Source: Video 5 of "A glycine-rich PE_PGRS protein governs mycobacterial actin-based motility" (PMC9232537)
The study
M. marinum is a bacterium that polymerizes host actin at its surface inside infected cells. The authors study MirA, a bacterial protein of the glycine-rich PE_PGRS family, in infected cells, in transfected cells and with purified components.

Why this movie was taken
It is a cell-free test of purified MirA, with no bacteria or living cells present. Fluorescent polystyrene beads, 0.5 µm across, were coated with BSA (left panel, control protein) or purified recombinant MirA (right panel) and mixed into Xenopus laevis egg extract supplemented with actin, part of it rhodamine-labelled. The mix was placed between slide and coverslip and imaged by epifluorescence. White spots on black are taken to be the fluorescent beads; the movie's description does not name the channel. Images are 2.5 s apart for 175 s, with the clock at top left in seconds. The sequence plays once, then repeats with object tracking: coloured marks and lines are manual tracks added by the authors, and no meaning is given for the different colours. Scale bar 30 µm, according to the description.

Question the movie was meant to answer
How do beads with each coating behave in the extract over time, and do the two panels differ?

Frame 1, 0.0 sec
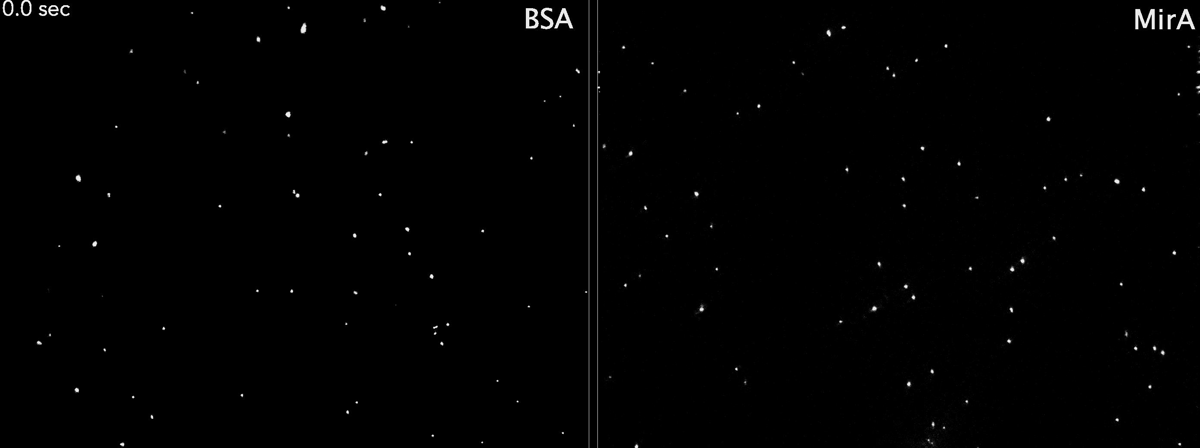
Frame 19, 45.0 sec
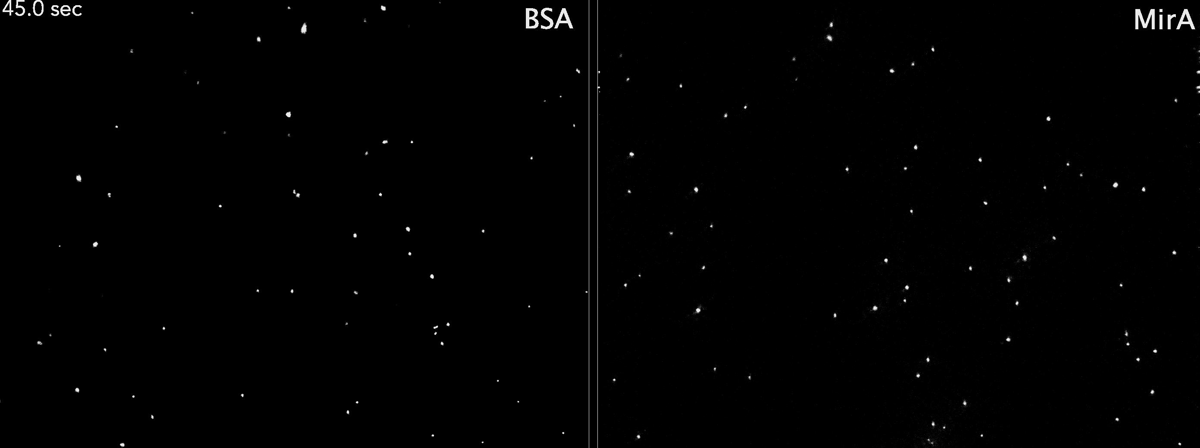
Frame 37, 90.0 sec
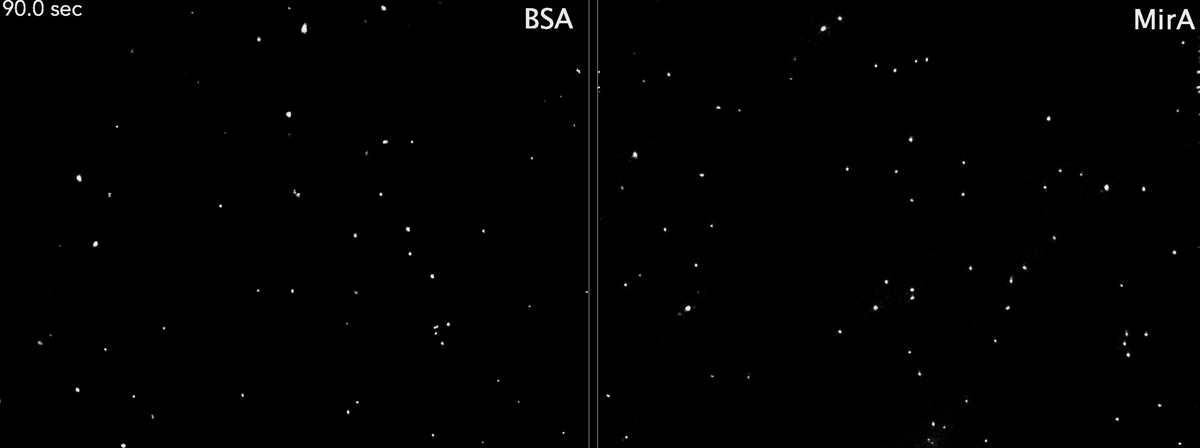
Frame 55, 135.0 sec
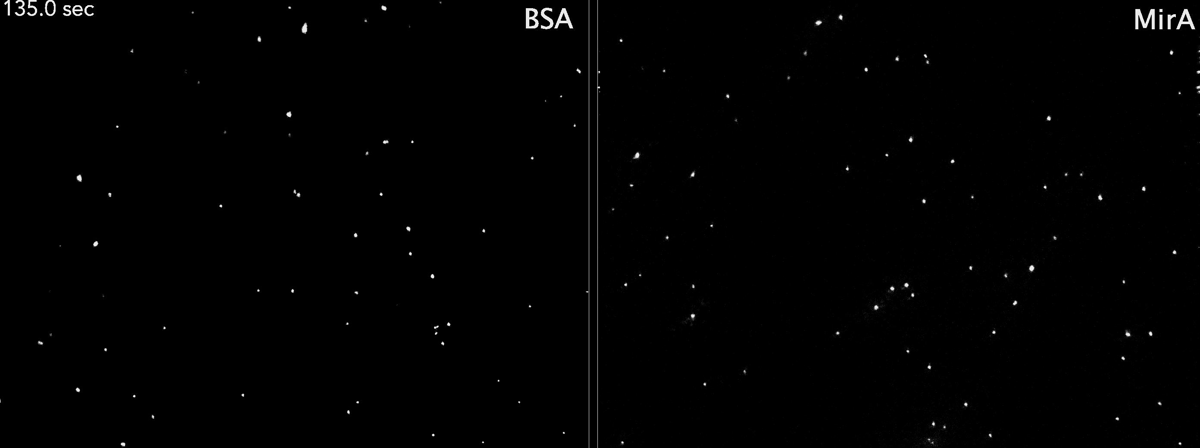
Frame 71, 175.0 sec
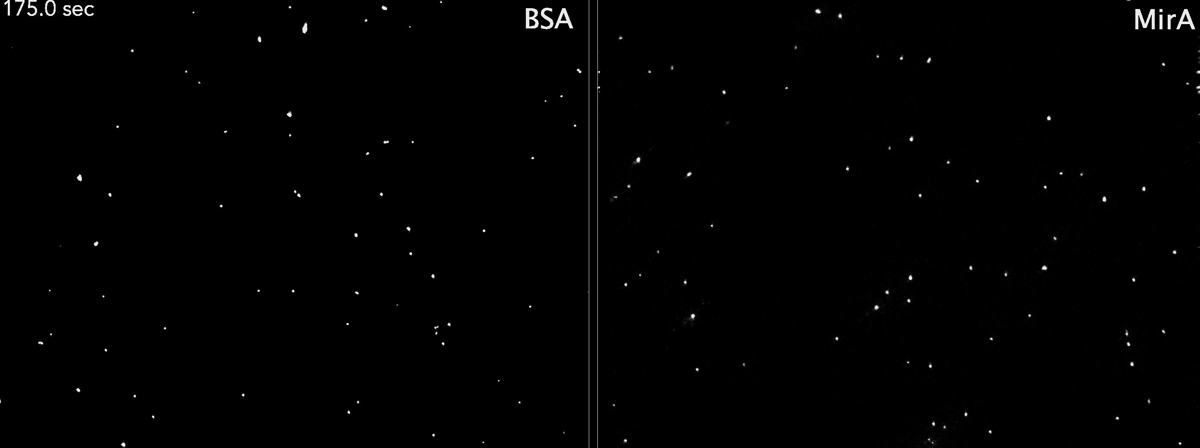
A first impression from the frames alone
The inert BSA control is the immobile one, while most MirA beads wander almost like free diffusers. Seen: no BSA bead makes a visible track in 175 s, whereas most MirA beads make folded, reversing paths from the first seconds. Established: a free 0.5 µm bead should show Brownian motion, and BSA is normally used to reduce sticking. The control is therefore probably attached or caged, and the panels differ in attachment as well as in any propulsion. Inference: MirA may act here partly as a release or anti-adhesion coating, for example by changing surface charge or hydrophobicity, or a short actin cloud may keep beads off the glass or fluidise the extract around them. Tracks that look random are also compatible with active shaking that reorients faster than 2.5 s.

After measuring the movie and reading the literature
Control beads are held; MirA beads mostly wander randomly
In this one movie all 57 tracked control beads stay put, while at least 46 beads coated with the bacterial protein MirA wander without directional memory, as drifting free particles would, so the movie mainly compares held beads with free ones and does not by itself show actin-driven propulsion.

What is not shown comes first. Movie 5 has no actin channel, no actin-blocked or inactive-MirA beads and no measure of bead height, and the BSA and MirA samples are separate fields. So the cause of holding, and MirA's part in release, are untested.

A half-micron sphere free in fluid extract must jiggle. All 57 tracked BSA beads are instead fixed to a tenth of a pixel or so. In the MirA field 52 of 70 tracks wander, representing at least 46 beads, and 18 are fixed or nearly so, 16 of them with the same residual jitter as BSA. Held and wandering MirA beads are intermixed and similar in brightness and spot width, which favours bead-by-bead attachment in that field. One bead is still for about 40 s and then moves. For BSA beads, glass and gel cannot be told apart.

The wandering is close to a random walk. Squared displacement grows in proportion to time from 2.5 to 80 s, exponent 0.985-0.996, or 0.993-1.024 in 41 full-length tracks. Ten-step efficiency is 0.33, as simulated. The tailed bead of Movie 4 gives exponent 1.84 and step correlation 0.80, so the measure can detect propulsion, though that control is one bead.

It is not perfectly simple diffusion. Step correlation is slightly above zero, 0.036, and six of 41 beads have slow phases that constant diffusion would rarely give. Contact with glass, loose tethers or changing actin could do this. Propulsion supplying whole steps would need to lose direction within about 0.3 s, but a partial active share with half-second memory is allowed.

The consequence is for measurement. Apparent speed falls with sampling interval, from 49 px/min at 2.5 s to 13 at 40 s. The paper sampled 0.5 um beads at 2.5 s and 1 um beads at 5 s; diffusion predicts a twofold difference in speed, about what Fig. 7b shows. That is suggestive only.

The paper plots immobile BSA beads and a mixed MirA population, and reads the speed as actin-based motility. I found no bead diffusion analysis in the passages searched. The nearest work, PEG-coated beads in extract, gives a similar mobility if scaled by diameter, but its own size rule would predict near-immobility at 0.5 um.

The first reader's observation is confirmed. A held control is well supported; a release effect of MirA is possible but untested. The Movie 4 tail, pyrene assays and N-WASP pulldown are not challenged. The deciding test is MirA beads with actin assembly blocked, on passivated glass, with actin and beads imaged fast.

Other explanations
1) Actin propulsion with very fast reorientation: about 20% as the main source. For: MirA activates N-WASP (Fig. 7c-f); the Movie 4 bead is propelled; lag-1 correlation exceeds zero; six of 41 beads change mobility. Against: to supply the whole step, direction must be lost in about 0.3 s or less at 2.1 px/s or more; with memory of 2.5 s or more, active motion is at most 11% of step variance. At 0.5 s memory, up to half is not excluded.
2) BSA beads caged in an actin gel while MirA beads fluidise it: about 20-25%. For: restoring actin slows larger proteins in extract; a gel of a few Pa would hide thermal jiggle below our noise (inference); the size rule in a check. Against: 16-18 held beads intermixed with mobile ones; no ensemble subdiffusion in the mobile beads.
3) A chamber accident (dried, gelled or differently prepared BSA sample): about 10% as sole cause. Against: Fig. 7b, three experiments, two sizes, BSA near zero, velocity analysis listed among blinded items.
4) Display or tracking artefact: under 3%.
5) Bulk flow: not the main cause; common step 0.37 px against 0.33 expected from independent beads.
6) MirA beads free because they were better blocked: weakened. Methods add BSA after MirA, so both coats carry BSA; MirA itself, its buffer or its surface density remain.

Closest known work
Nearest: PMC10923802 (opened): PEG-coated 40-200 nm polystyrene beads diffuse in Xenopus extract, 100 nm D 0.36 um2/s, alpha 0.88. Same kind of medium and particle; smaller beads, cytochalasin present, no actin nucleator. Left as new: the stuck-versus-diffusing reading of a published actin-motility bead assay.
PMC9232537 (source, opened): same experiment plotted as speed; no bead diffusion analysis found.
PMC8303845 (opened): 40 nm neutravidin beads in extract with cytochalasin, alpha 0.89; coat chosen to limit unspecific binding.
PMC11648914 (opened): protein diffusion in extract depends on charge, viscosity (2.3 cP bulk) and actin; proteins, not beads.
PMC3281059 (opened): WCA-coated beads and nanofibres with BSA-blocked particles and glass; tailed propulsion, no held-versus-free comparison in the passages read.
PMC11237086 (opened): no match for bead terms.
Ten searches found no re-examination of the MirA bead assay; paywalled work was out of reach.

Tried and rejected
Drift and bulk flow as the source of motion. Hidden dim mobile BSA beads (clipping simulation and low-threshold search). A frozen BSA sequence (frame noise, slow drift and a dim frame are present). Track fragments driving the result (full-length tracks agree). A persistent subset like Movie 4: 3 of 41 above the 97.5% limit, 2 below the 2.5% limit, none near 0.80. Constant diffusion for every bead: rejected for at least six of 41. Deciding passive versus active from the size of D: abandoned, because the scale is borrowed from the paper's speeds and viscosity rules disagree by orders of magnitude. Spot width as proof that BSA beads lie in one plane: abandoned, because display clipping differs between panels.

